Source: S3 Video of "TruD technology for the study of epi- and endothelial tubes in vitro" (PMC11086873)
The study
The author casts tubes of epithelial or endothelial cells in collagen I gel inside small 3D-printed chips. A needle leaves a pore in the gel, cells are injected into it, and they are cultured for about 5 days.

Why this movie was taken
It is part of a test of chips modified for flow. A chip holding a tube of MDCK (dog kidney epithelial) cells expressing EGFP was joined to an open reservoir, so that hydrostatic pressure could act as the driving force. Boluses of about 250 µl buffered saline containing 5% (v/v) red fluorescent microspheres (1-5 µm range) were pipetted into the reservoir during live imaging, repeatedly at five-minute intervals. This movie is labelled t = 0 min; a companion is labelled t = 15 min. Single panel, greyscale, epifluorescence with a monochrome camera and 10x objective; the bright signal is taken to be the microspheres. The paper does not give the frame interval, and no clock or scale bar is visible in the frames checked.

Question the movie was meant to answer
What do the microspheres do in the tube after a bolus is added to the reservoir?

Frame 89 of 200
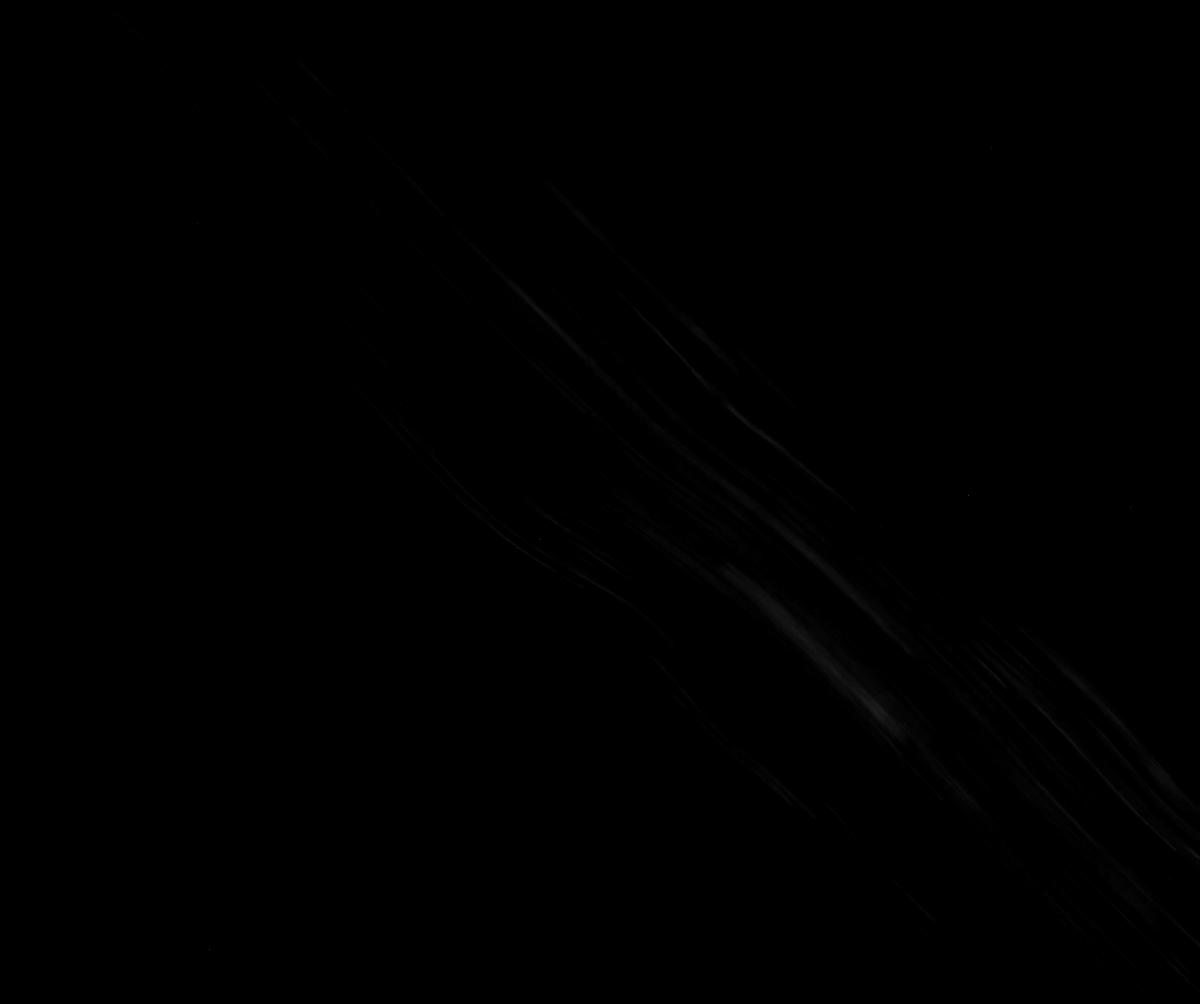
The system is an artificial kidney-type tubule: MDCK cells lining a needle-cast pore in collagen I gel. MDCK cells typically form a polarised monolayer sealed by tight junctions, with apical membranes facing the lumen and basal surfaces on matrix. That arrangement lets a renal tubule carry fluid along its lumen while the epithelium controls what crosses the wall. Here a reservoir supplies the pressure: an added bolus raises the fluid head and should push saline through an open lumen until the levels equalise. The microspheres, too large to pass between sealed cells, report that flow; the cells' EGFP is not evident, so the wall must be inferred.

The bolus is arriving. The lumen holds no detectable beads until about frame 45; then a few enter from one end, mid-lumen first, and run to the other. Their speed roughly triples by frame 89, so the driving pressure is probably still building, and each bead smears into a long streak within one exposure. Beads reach the middle before the edges, as expected when laminar flow carries central fluid ahead of fluid at the wall. Streaks run side by side and bend together midway, perhaps where cells or gel bulge inward. None obviously spills into the gel, but so few beads cannot establish that the epithelium is continuous or leak-tight.

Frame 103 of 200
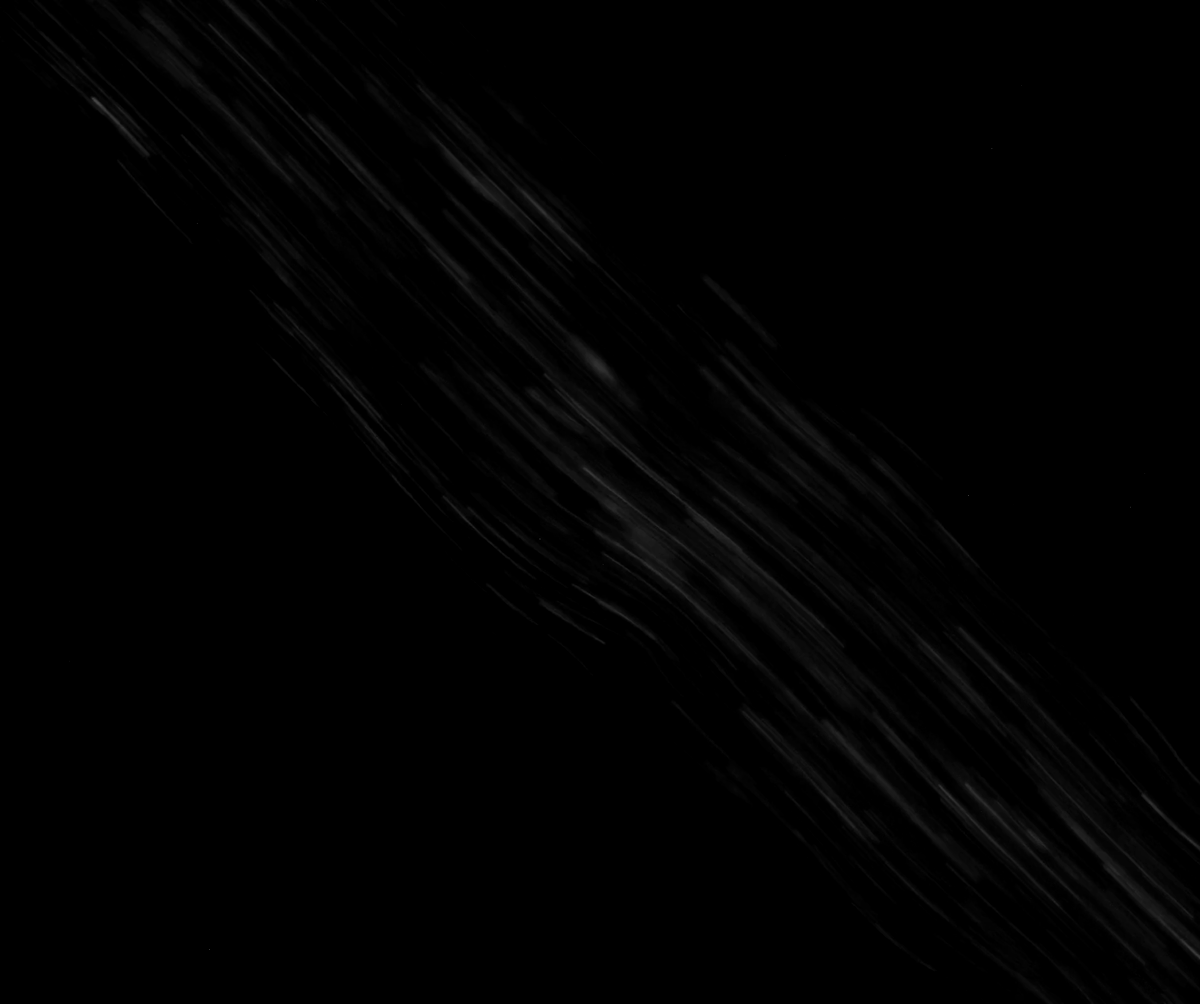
The tubule is now carrying more microspheres, and the flow is probably slowing. Tracks that ran through much of the lumen as long, faint lines have become shorter, brighter dashes, most clearly toward the end of the interval. If exposure is constant, each bead is covering less distance and leaving more light along its path. The likely cause is a declining pressure difference as the reservoir drains and levels equalise, though added downstream resistance is possible. Beads now occupy nearly the full lumen width, consistent with a denser part of the bolus arriving, but slower beads are also easier to detect, so the increase may be overstated.

Several tracks near the wall are shorter than central ones, as expected of laminar flow with drag at the wall. The bend stays put, supporting a fixed irregularity in the wall. No beads visibly enter the gel, and no clear widening of the tubule can be separated from its fuller bead coverage.

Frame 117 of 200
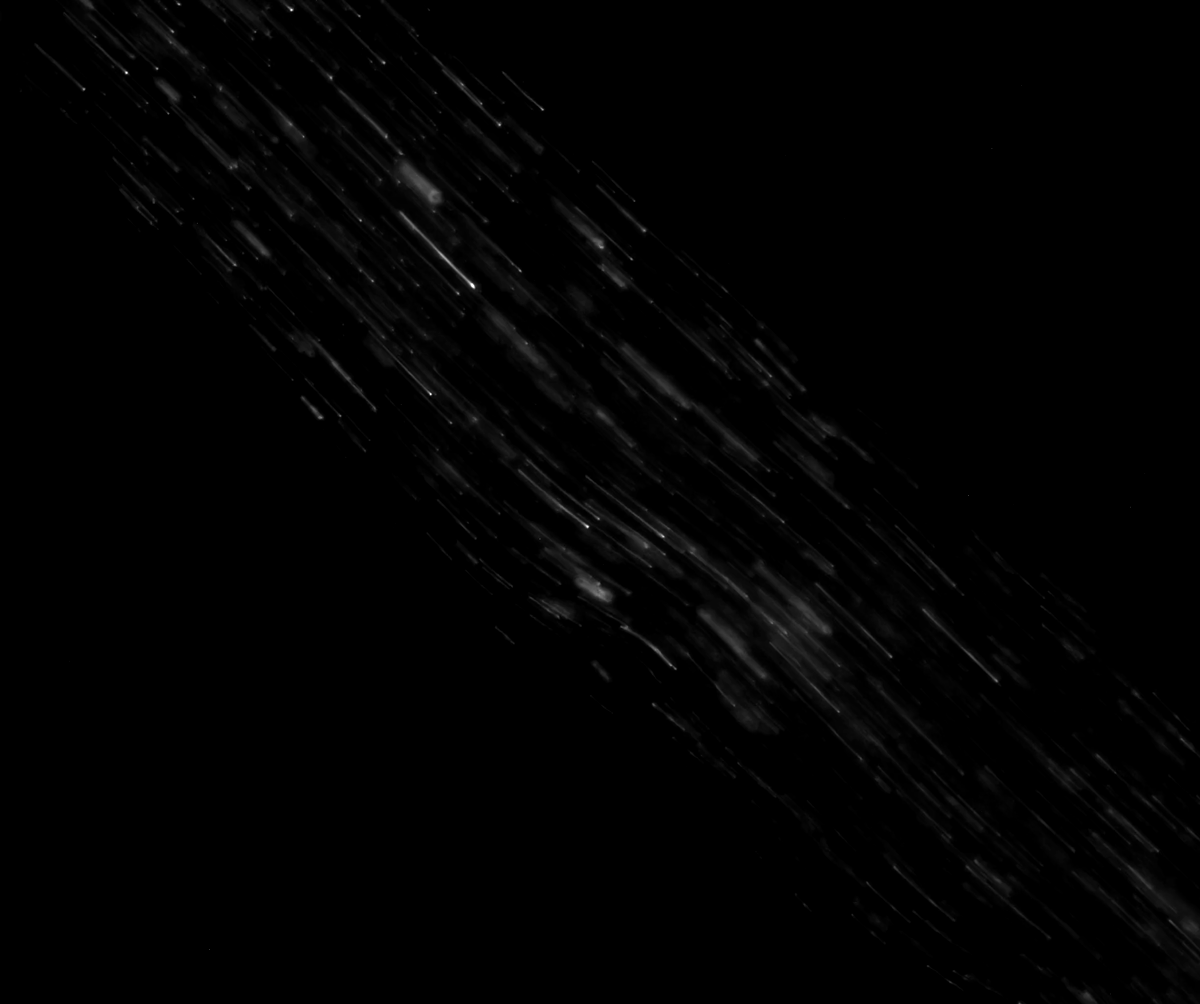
The tubule is still conducting the bolus in one direction, but more slowly and now in pulses. Two hazy beads or clumps can be followed upstream to downstream past the bend. The central one covers less distance overall, yet its steps roughly halve and double between frames 113 and 117, while the one nearer the wall lags behind it, supporting the wall-drag reading. This fits a shrinking pressure head interrupted by brief jolts, perhaps from pipetting or movement of the reservoir, and no reversal appears. Beads first entered the empty lumen from the upstream end, so the reservoir probably feeds that end.

At frames 105, 107 and 114–116 tracks shorten and carry bright dots at one or both ends. Total bead light stays nearly constant while steps change about twofold, so beads really do pause and surge within an exposure; flickering illumination would not do this. Shear on the MDCK cells should pulse with them.

Early on, a few beads beside the bend trace short, crooked paths while neighbours stream past, probably in a sheltered recess or small eddy beside the bulge. Beads fill the stream without visibly entering the gel, so the tube retains them at this scale; that does not test tight-junction sealing.

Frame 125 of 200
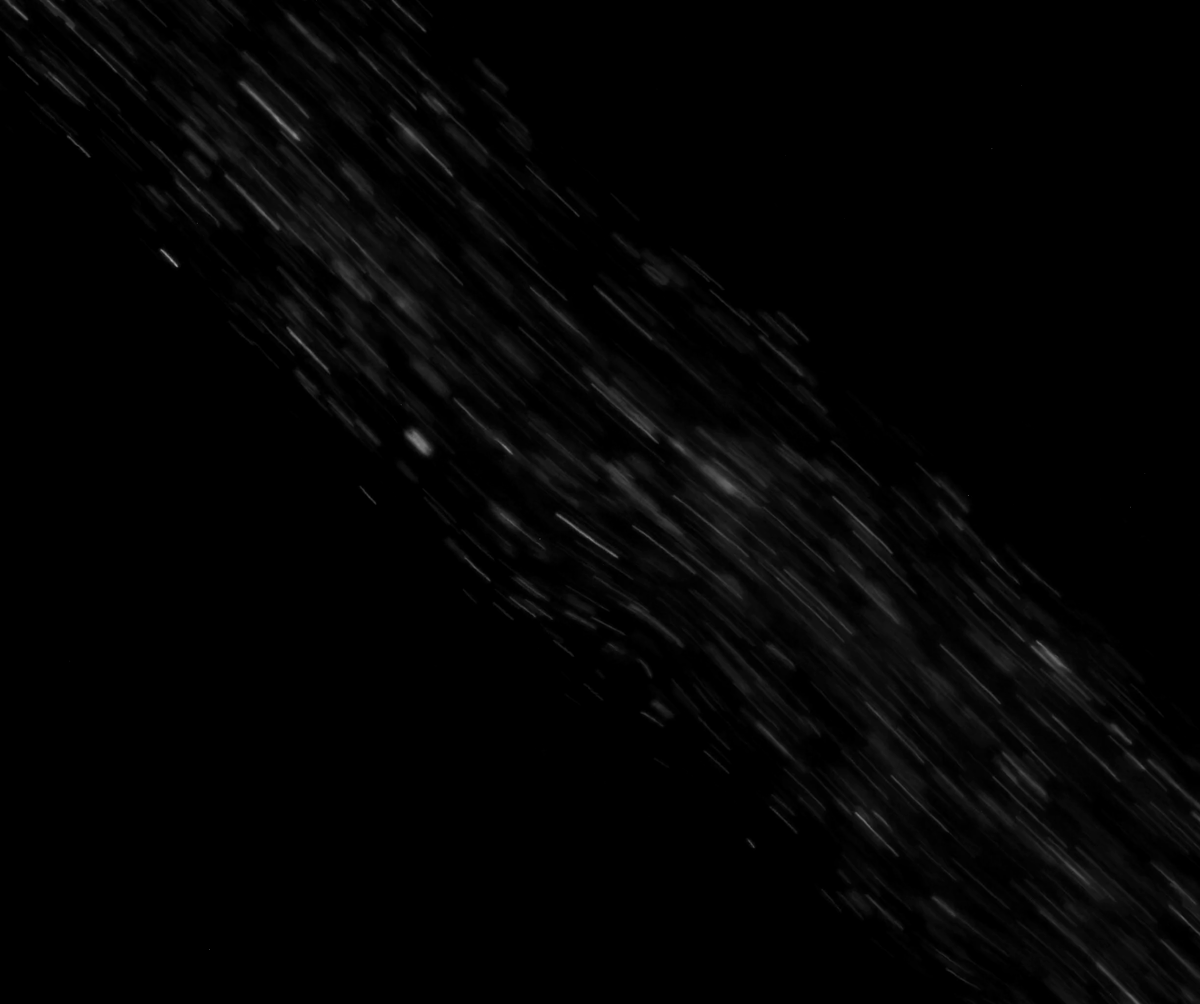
The tubule is carrying fluid more evenly, and the fast slowing described earlier has largely levelled off. The two hazy beads or clumps followed before keep the same direction with nearly even steps, and flow across the lumen falls by only about 15% from frame 118, so the pressure head is now declining slowly. A brighter, fuzzy cluster overtakes them, moving about 1.5 times as fast as the central one and 2.5 times as fast as the one nearer the wall.

Next to the wall beyond the bend, another bead barely creeps in that direction. Together these speeds support laminar flow with a wall layer close to rest. That velocity gradient would put shear on the MDCK cells' apical surfaces; in other studies, renal epithelia sense such flow partly through primary cilia (PMC4448211), but no cell response is visible here.

The bright track ends vanish after frame 117 as the steps even out, so the jolts that made the flow pulse have passed. Beads still curve around the bulge without visibly entering the gel.

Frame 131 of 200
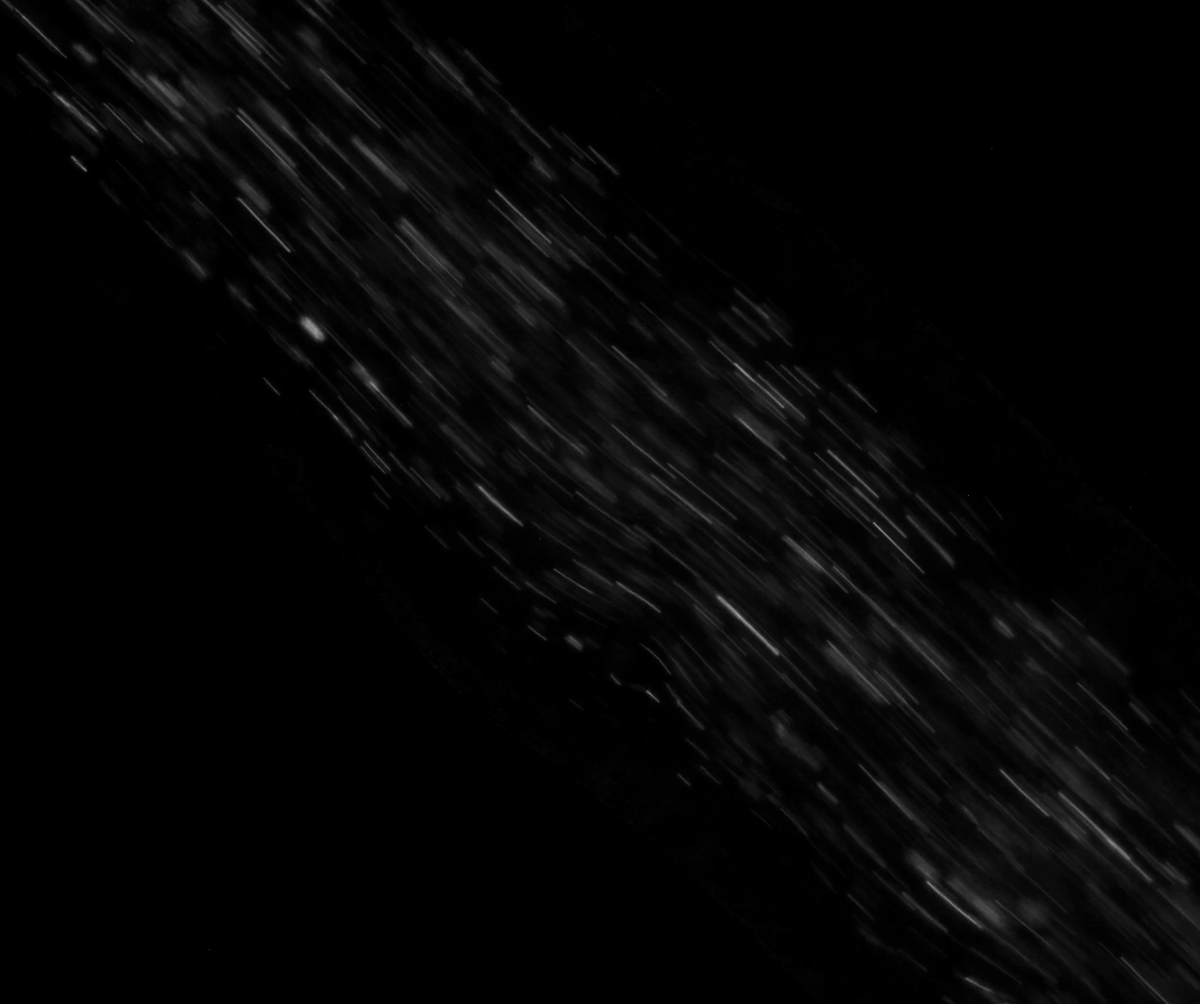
The tubule is still in one-way throughflow, and it is slowing gently. A hazy bead near the wall past the bend advances in nearly equal steps, while a sharper one deeper in the stream covers just over three times as far per frame, also almost evenly. Measured over many beads, however, fast and slow layers together lose about 10% between frames 125 and 131, as expected of a slowly falling pressure head. Another dense group of beads enters from upstream. Successive streaks of the faster bead meet almost end to end, so streak length serves as a local speed map, strengthening the wall-drag reading.

Beside the bulge, one bead creeps steadily downstream without circling or sticking. That favours slow flow along a sheltered wall over the eddy suggested earlier.

Very faint borders now appear outside the bead stream on both sides, possibly the cell layer or the pore edge. They brighten as the bead load rises, which favours scattered bead light over EGFP. If so, beads mark where fluid moves, not the wall itself.

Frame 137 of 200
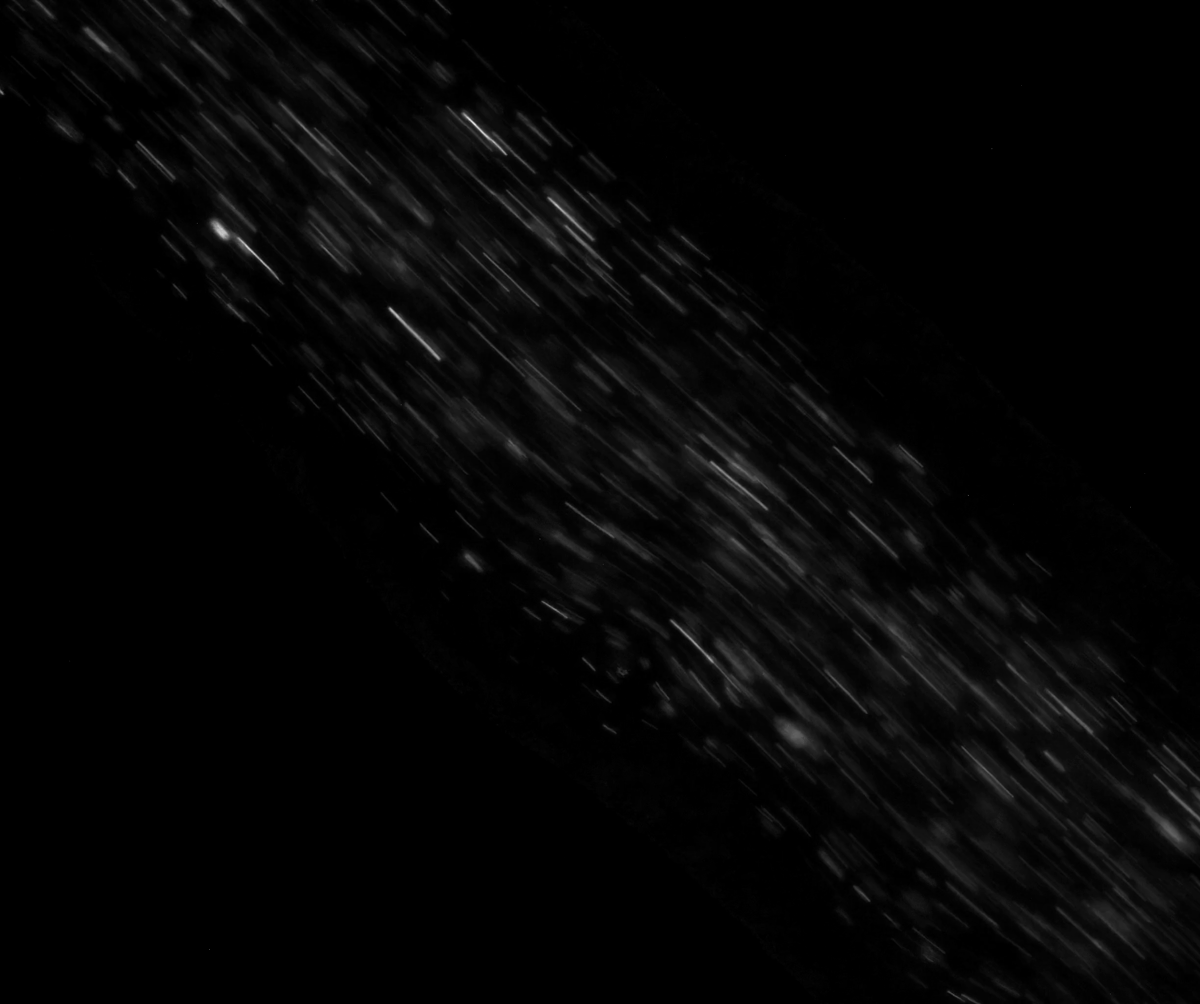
The tubule is still perfused in the same direction, and its flow is spreading the bolus along the lumen. A sharp bead and a hazy group near the wall enter the bend region together, but by the end the bead is well ahead of the brightest hazy clump. They probably lie at different depths: laminar flow carries central fluid ahead of fluid near the epithelium, so a solute pulse should also reach different parts of the wall at different times.

The hazy wall bead keeps nearly even steps, and a faster, deeper bead still moves about three times as far per frame. The deeper bead slows perhaps 10% after leaving the bend. Other beads, fast and slow, also tend to lose several per cent over these frames, so a small further loss of head is at least as likely as local widening.

Beside the bulge, one bead shrinks from a short streak to a nearly stationary dot. The earlier "steady" creep was therefore too simple: this recess is close to stagnant, so shear on its wall should be low. Drag, brief wall contact or movement in depth could explain the stall; adhesion is not established.

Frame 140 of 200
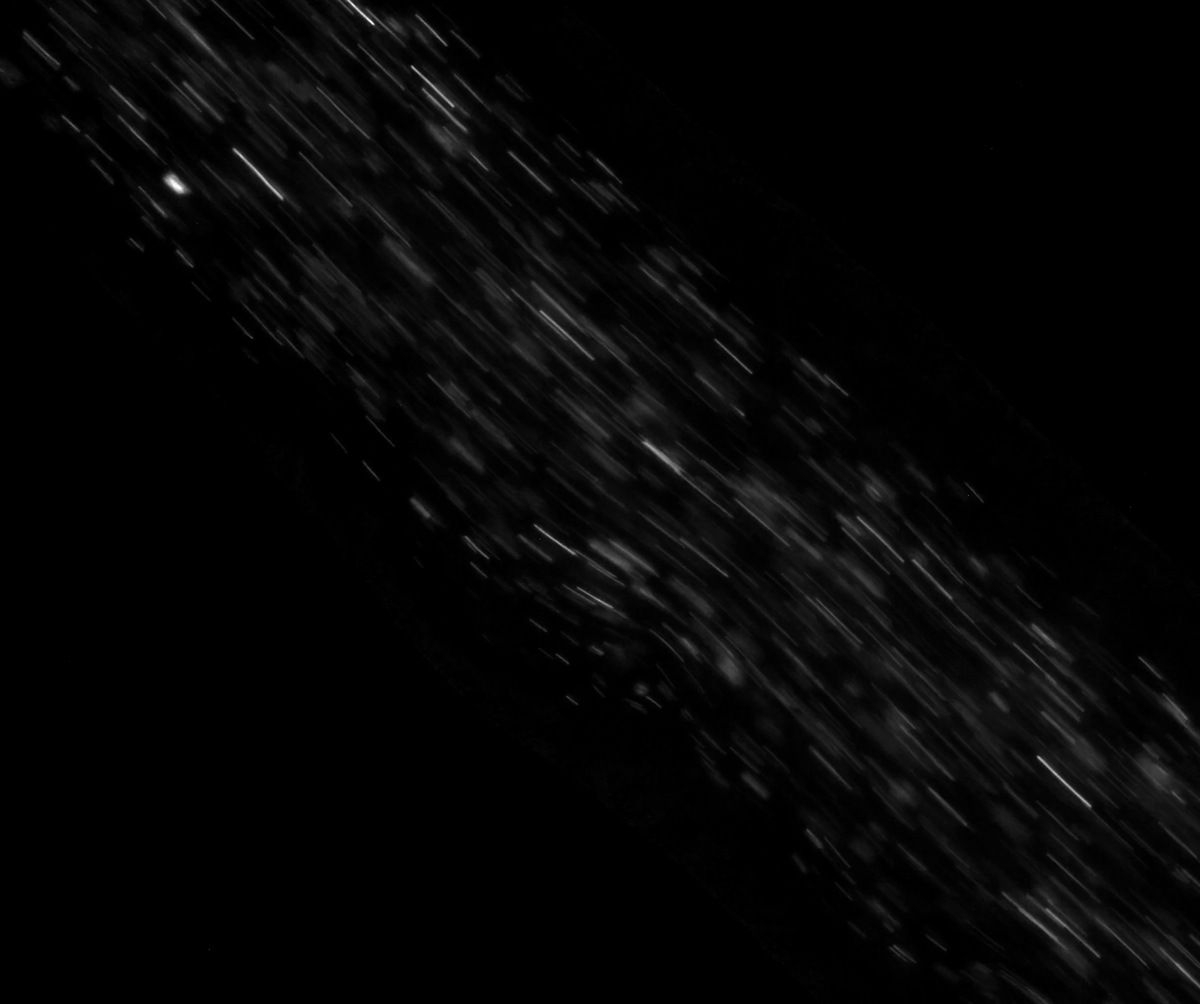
The tubule's throughflow holds steady over these frames, though it is now roughly a quarter slower than around frame 118. A sharp bead downstream of the bend advances in almost equal steps, and its successive streaks nearly meet. A bright hazy bead or clump closer to the wall takes steps about 3.5 times shorter, also evenly, so the sharp bead closes most of the gap behind it. Steps this even show that the head falls too slowly to see across a few frames; the loss appears only over tens of frames.

The wall irregularity does alter speed locally: a hazy clump rounding the bulge and a near-wall bead just beyond it each lengthen their steps slightly. Narrowing could accelerate the fluid, but drift in depth toward faster layers would look similar.

In the recess, one dot creeps, yet the outermost bead keeps moving downstream in short, regular steps. Calling the whole recess nearly stagnant was therefore too broad; slow fluid still sweeps part of it, so the epithelium there probably experiences weak, uneven shear. No bead visibly sticks or crosses into the gel.

